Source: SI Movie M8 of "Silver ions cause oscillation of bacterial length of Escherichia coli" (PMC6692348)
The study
The authors treat live Escherichia coli with silver ions (Ag+), which are antimicrobial, and use time-lapse microscopy to follow the shape and length of individual cells for up to about 12 h.

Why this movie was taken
It is one of several single-cell crops from larger fields, used to document how individual bacteria respond to silver. The strain is a K12 Δhns Keio strain (JW1225) carrying a plasmid for H-NS fused to mEos3.2, but the imaging is phase contrast, so no fluorescence is shown and the cell appears dark on a grey, grainy background. Cells were grown to OD600 about 0.3, given 60 µM Ag+ (from AgNO3), and placed under an agarose pad of growth medium with 60 µM Ag+ at room temperature. Single panel. Original frames were 8 s apart with autofocus and drift correction; the file seems to repeat frames, so its exact time step is uncertain. Original pixel size 160 nm; the black bar at top right appears to be a scale bar, length not stated. No clock.

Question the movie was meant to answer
How, if at all, do the length and outline of this bacterium change over time in silver ions?

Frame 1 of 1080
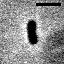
A single *E. coli* cell is held under agarose in growth medium containing 60 µM Ag+. Its shape depends on a peptidoglycan wall stretched by turgor. Normally MreB-guided synthesis lengthens the side wall at near-constant width, and FtsZ then directs a septum at midcell, so the rod roughly doubles in length and divides. Silver ions are known from other work to bind thiols in respiratory enzymes and envelope proteins, weaken the membranes and disturb DNA and its associated proteins. Length is therefore a useful readout: continued growth, growth without division, arrest, or shrinkage through loss of water and turgor would each change the outline differently. This strain lacks chromosomal *hns* and carries H-NS–mEos3.2 on a plasmid, but phase contrast shows only the cell's dense mass.

At the start the bacterium is still an intact rod, about three times longer than wide, with rounded poles and a slight bend. It shows no bulge, bleb or ghost-like fading, so the cell has not visibly lysed. The faint narrowing along one flank is too shallow to call a septum. The cell's interior is uniformly dark, so the nucleoid and any plasmolysis gap cannot be judged, and one frame cannot show whether it is growing. Silver was added before imaging, so this is not an untreated baseline.

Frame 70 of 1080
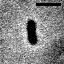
The bacterium stays intact and nearly the same size, so silver has caused no rapid lysis or collapse, but it is also not growing as a healthy cell would. A wider-field movie of this same cell carries a clock, which puts this interval at about 45 min. The rod stays close to 4 µm long, and its gain of about 2% is no larger than the flicker between frames and comes while the background is dimming, which alone widens a dark outline slightly.

Untreated *E. coli* in growth medium at room temperature would probably have lengthened by well over 10% in 45 min, so wall synthesis seems strongly slowed or stopped already, although there is no untreated cell here to compare with. Marked turgor loss is unlikely, since the rod has neither shortened nor thinned. The shallow waist near midcell, deeper on the concave flank, stays where it was without narrowing, so no septum is closing. Phase contrast cannot show early damage to respiration or the membrane.

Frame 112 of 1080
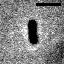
The bacterium neither elongates measurably nor collapses over another 28 min or so. Its length stays near 4 µm, rising and falling by a few percent with no steady direction, and the slightly shorter outline at the end is not shrinkage. After about 73 min, a cell growing normally at room temperature should probably have added clearly more length than this flicker, so silver has likely arrested growth or slowed it strongly.

A shallow waist, mainly on the concave flank, blurs from view to view but over successive views stays near midcell, about a tenth narrower than the cell on either side. A septum driven by FtsZ would deepen as new wall is built inward, and this one does not. It could be the inner side of the bend or a constriction that stalled before the record began.

The constant width and strong halo suggest that the wall is holding and that the cell has not lost much of its contents.

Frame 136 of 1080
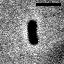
The bacterium keeps its length, width and slight bend for a further 16 min, so it shows neither measurable growth nor collapse in silver. Its length changes by less than 1% once frame-to-frame flicker is averaged out, and no single longer or shorter view marks resumed elongation.

The shallow waist near midcell is no deeper. A closing septum would pinch the whole circumference and keep narrowing, so this is more likely the inner side of the bend, or a constriction that has stalled, than active FtsZ-driven closure.

The bright halo around the rod is as strong as before, which suggests that most of the cell's dry mass is still inside. About 89 min have passed without elongation, long enough that slow room-temperature growth becomes a poor explanation and growth arrest by silver a better one, though without an untreated cell this remains an inference.

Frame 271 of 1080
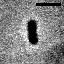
The bacterium still neither lengthens nor collapses over another 91 min, which makes arrested or very strongly slowed growth the likely reading. Its length stays near 4 µm, within about 1% from one end of the interval to the other, and the larger swings in between reverse. Three hours have now passed since the start. Untreated *E. coli* in good medium at room temperature would probably have grown by half or more, and perhaps divided, in that time.

The waist on the concave flank keeps its place near midcell and is no deeper than at the start, so septum closure remains unsupported. The steady width and strong halo suggest that the wall and membranes still hold the cell's contents. Silver may be limiting energy supply or envelope synthesis without yet breaking the permeability barrier. In other work, *E. coli* that silver kept from growing for a day could still form colonies once the silver was removed (PMC4699211), so arrest does not show that this cell is dead.

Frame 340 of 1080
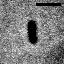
The bacterium's long steady state breaks late in this interval: it begins to shorten and to lose its optical density. Its length is level until about 190 min, reads about 5% longer, near 4.2 µm, for some 25 min, then falls from about 220 min to roughly 3.9 µm at the end (about 225 min). The bright halo fades at the same time, to about half its earlier strength.

A general focus change is a poor explanation for the loss, because a neighbouring cell in the wider field keeps its halo and shows no such fall. The halo reports how far the cell's contents delay light, so a failing permeability barrier that lets solutes and cytoplasm escape would weaken it while turgor falls and the rod shortens. The brief lengthening before the drop might be swelling as ion pumps fail, but focus flicker in that neighbour is about as large, so this is a guess.

The waist on the concave flank does not deepen, so there is no sign of FtsZ-driven closure, and no bleb or burst is seen.

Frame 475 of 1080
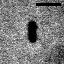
The bacterium is losing length and density, and no longer just flickering. The drop that had just begun runs on to about 240 min: from its longest, the rod loses about 10% within roughly 20 min, then shortens much more slowly to about 3.65 µm at 316 min, with width unchanged or slightly greater. One pole draws in by about 0.3 µm while the other stays in place.

The halo nearly vanishes, and in the wider field, whose display is not clipped to black, the cell body pales while neighbours stay dark and mostly keep their length. A cell that lost only water should become more refractive. Paling during shrinkage therefore suggests that silver-damaged membranes are letting solutes and some cytoplasm escape, with turgor falling alongside.

The *E. coli* wall is more compliant along the axis than around the girth (PMC3930494), which fits shortening without thinning. Withdrawal of the cytoplasm from one pole inside the wall would look similar. The waist on the concave flank has not deepened, so the cell is not dividing.

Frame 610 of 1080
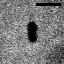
The bacterium keeps shrinking along its axis, now slowly: it loses about another 5% over 90 min and is about 3.4 µm long at 405 min. Its width hardly changes, so it is a little over twice as long as wide, compared with about three times at the start. The same pole draws in by a further 0.2 µm while the other holds its place.

A sudden osmotic shock shrinks *E. coli* within seconds (PMC3325977). A decline over hours better fits gradual loss of solutes through damaged membranes, with the stretched wall relaxing or the cytoplasm withdrawing from one end. A slight tilt could shorten one end, but would not by itself explain why the halo has almost gone and why the whole body is paler in the wider field. Turgor itself is not measured here.

The concave flank keeps its shallow waist without deepening, so the cell is still not visibly dividing. The body looks solid black only because the display is clipped, so slow loss of contents cannot be excluded, although no burst or bleb occurs.

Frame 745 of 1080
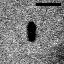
The bacterium's shortening slows further: it loses only about 3% over this 91 min interval, ending near 3.3 µm at about 496 min, and does not spring back. Staying short for hours after the drop strengthens the case that the loss is real, and the small dips and recoveries in between are flicker.

One possible explanation is that most turgor has gone and the wall is nearing its relaxed length, leaving little elastic stretch to release. The dimensions alone cannot show this, and leakage has probably not stopped: in the wider field the cell body goes on paling relative to its neighbours, as it would if dry mass were still being lost.

The waist on the concave flank is no deeper, as expected for a bend or a stalled constriction and not for FtsZ-driven closure. The lower half looks narrower only at the last moment, so this is not yet thinning. No bulge or burst appears, and growth has not visibly resumed after more than 8 h.

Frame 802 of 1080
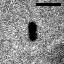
The bacterium mostly holds the shorter size it reached earlier, with no regrowth and no division. Over about 37 min its length eases down by only a percent or two. The last view reads shorter and narrower, but the background is briefly much brighter there, which trims every dark edge, so it is not a new burst of shrinkage.

The near-plateau in length therefore still stands at about 533 min. Probably most of the wall's elastic stretch has been released, while the still slowly paling body in the wider field suggests that loss of contents through silver-damaged membranes continues at a low rate. Without enough turgor and energy-dependent peptidoglycan synthesis, the cell would not be expected to lengthen again.

The waist on the concave flank blurs and sharpens from view to view without deepening, so FtsZ-driven closure remains unsupported. The outline is unbroken, which argues against bursting but does not show that the cell is alive.

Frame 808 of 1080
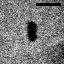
The bacterium stays at its shortened size, with no measurable growth, further shrinkage or division over about 4 min. It reads about 4% longer at the end and also slightly wider, which simply reverses the dip at the end of the previous interval now that the background has returned to its usual level. Loss and regain in both directions so quickly is an edge effect of the brightness, and neither wall synthesis nor re-swelling needs to be invoked.

The notch on the concave flank looks sharper in the last view, but it varies from one view to the next and is no deeper over successive views, so FtsZ-driven closure remains unsupported. The rod stays unbroken, consistent with a wall that keeps its form while silver probably keeps growth arrested. So brief an interval cannot show whether slow leakage has ended or whether the cell is still alive.

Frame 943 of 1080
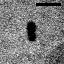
The bacterium remains on its shortened plateau, neither regrowing nor dividing in silver. Over 91 min its length changes by less than 1%, at unchanged width, and stays near 3.2 to 3.3 µm. Two earlier intervals of the same duration took off about 6% and 5%, so the slowdown is real.

In other work, *E. coli* walls under turgor were about a tenth longer than after a hyperosmotic shock, and shortened further when detergent lysed the cell (PMC8418109). This rod has lost nearly a fifth of its length, so turgor loss alone may not account for all of it. Weakening of the outer membrane, which shares the load, or withdrawal of cytoplasm from one pole could add the rest. Balanced leakage remains possible, and turgor is not measured here.

The waist on the concave flank is clear at the end but no deeper overall, so FtsZ-driven closure is still unsupported. After about 628 min the outline is unbroken, which argues against bursting. The paler body in the wider field shows that it has nevertheless lost density.

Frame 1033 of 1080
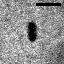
The bacterium stays on its shortened plateau: over about an hour its length varies by only a few percent and ends within about 1% of where it began, with no lasting change in width. It neither regrows nor re-swells, so nothing suggests that it has restored turgor or resumed wall synthesis in silver. The stable length still fits a relaxed wall resisting further contraction, with growth probably arrested, though very slow leakage could go unseen in length.

The sharp notch on the concave flank softens to the same shallow waist as before, which gives no support to a closing septum. In the last view both flanks look slightly paler near midcell and the poles rounder, but the background is briefly much brighter there and the middle had looked straight-sided just before. So sudden a change is more likely an effect of that brightness than FtsZ-driven constriction, although a body that has already lost density would show it more readily. The rod is unbroken after about 688 min, and viability remains unknown.

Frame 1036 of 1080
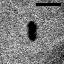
The bacterium does not visibly change over little more than a minute: its length ends within about 1% of where it began, with no consistent change in width, so it remains on its shortened plateau. Measurable wall growth would not be expected in so short a time even without silver, but a sudden lysis could have shown, and none did.

The paler flanks near midcell in the previous note are gone as soon as the background returns toward its usual level, leaving a nearly straight-sided middle. An FtsZ-driven constriction would not open again so fast, so this supports the reading that they were an effect of brightness at the edge. The poles look more tapered at the end, but they were blunter just before, so this is probably flicker too. The rod stays whole, which still fits a wall keeping its form while silver probably keeps growth arrested.

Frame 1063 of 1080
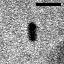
The bacterium stays on its shortened plateau for about 19 min and neither regrows nor divides. Its length holds nearly level until the last view, then reads about 4% shorter with trimmed flanks. Because this coincides with a brief, strong brightening of the whole background, like the earlier dips that reversed, it is more likely an edge effect than renewed turgor loss.

The flanks near midcell and in the lower half look paler again in that view. FtsZ-driven constriction would build up gradually, so the recurrence under similarly bright conditions does not support a septum. The sudden paling itself is a brightness effect, but it can show because this cell has become less dense: in the wider field its body is clearly paler than its neighbours, as expected if silver-damaged membranes have let contents escape over hours. The rod is unbroken after about 708 min, which fits a relaxed wall around partly emptied contents, with growth probably arrested.

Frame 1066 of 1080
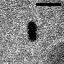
The bacterium stays on its shortened plateau, with no sign of growth, division or further collapse over little more than a minute. The rod reads roughly 5% longer and slightly wider, which undoes the small dip at the end of the previous interval. New wall could not be built that fast at room temperature. Rapid water re-entry could swell a cell within seconds, but nothing here would drive it, and the edges gain exactly as the bright background falls back, so contrast is the simpler explanation.

The paler flanks near midcell and in the lower half look black again because the display is clipped, so their return does not show that contents were regained or never lost. The cell had already paled over hours in the wider field. The shallow irregularities left on the flanks do not form a septum. The outline still fits a relaxed, unbroken wall with growth probably arrested by silver, though it does not show whether the cell is alive.

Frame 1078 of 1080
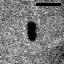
The bacterium ends the record on its shortened plateau, with no growth, division or collapse over the last 8 min. Its length dips by a few percent and recovers within a few frames, ending within about 1% of where it began at nearly the same width. This is flicker; neither turgor loss nor re-swelling is needed to explain it.

The waist near midcell on the concave flank is about as shallow as it was at the start, while the opposite flank stays nearly straight. FtsZ-driven constriction would narrow both sides and deepen at that site, so a slight bend or a stalled constriction fits better.

Over about 12 h the rod held its size for more than 3 h, then shortened from about 4.0 to 3.2 µm, mostly from one pole, and stopped. Its halo disappeared and its body paled in the wider field. That sequence best fits silver-damaged membranes failing, with loss of turgor and of contents while the wall kept its form, though neither leakage nor turgor was measured directly. The unbroken outline argues against bursting but does not show survival.

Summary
*E. coli* keeps its rod shape because turgor stretches a peptidoglycan wall. Growth adds new wall along the sides, and FtsZ directs division. In other work, silver binds thiols and other electron-donating groups and damages respiration and membranes (PMC4699211), which could stop wall synthesis and let ions, water and contents escape.

The same cell appears in a wider-field movie with a clock, which sets the time: each distinct image is 80 s apart and the record covers about 12 h. For just over 3 h (to about frame 285) the bacterium stayed near 4.0 µm long and neither lengthened nor divided. After a brief reading about 5% longer, it lost about 10% of its length within roughly 20 min (about 220 to 240 min, frames 331–361), and its halo faded sharply at the same time. It then shortened slowly to about 3.3 µm by 496 min (frame 745) and levelled off near 3.2 µm from about 540 min to the end, about 20% shorter than before the drop. Width changed little. In the wider field, where the interior is not clipped to black, the cell body paled for hours. Failure of silver-damaged membranes, with loss of turgor and contents, is the likely explanation, but neither was measured directly.

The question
The movie answers this for one cell: the bacterium did not elongate in silver, and it shortened. Frames 1 and 271 show a rod nearly three times longer than wide; frames 745, 1033 and 1078 show one a little over twice as long as wide. The outline stayed rod-like. A shallow waist near midcell, mainly on the concave flank, was present throughout and never deepened.

The shortening was lopsided: one pole drew in by about 0.7 µm and the other by about 0.1 µm. Most neighbours in the same field kept their length and darkness through the hours when this cell changed, so focus, drift or lamp brightness cannot explain it. It also means that this response is not typical of every cell at that time. There is no untreated control here, so silver as the cause rests on the design of the study.

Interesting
1. *A long lag, then an abrupt step.* More than 3 h without growth was followed by a drop in length and halo together within about 20 min. This suggests one cell's permeability barrier failing at a particular moment after a long arrest, while neighbours held. Fairly sure of the sequence, less of the cause. Test with a membrane-potential dye and propidium iodide in the same cells.

2. *Shortening mostly from one pole, without thinning.* The wall may have relaxed along its more compliant axis (PMC3930494), or the cytoplasm may have withdrawn from one pole inside the wall. In other work, turgor stretched the wall by only about a tenth, and lysis shortened it further (PMC8418109), so a loss of 20% may need more than turgor loss. Sure of the lopsided change, unsure which. Test by labelling wall (fluorescent D-amino acid) and cytoplasm together.

3. *Loss of density during shrinkage.* Water loss alone should concentrate the contents and strengthen phase contrast, yet the halo vanished and the body paled, so dry mass probably leaked out without a visible burst. Fairly sure of the paling, moderately sure of leakage. Test with quantitative phase imaging and a cytoplasmic fluorescent protein.

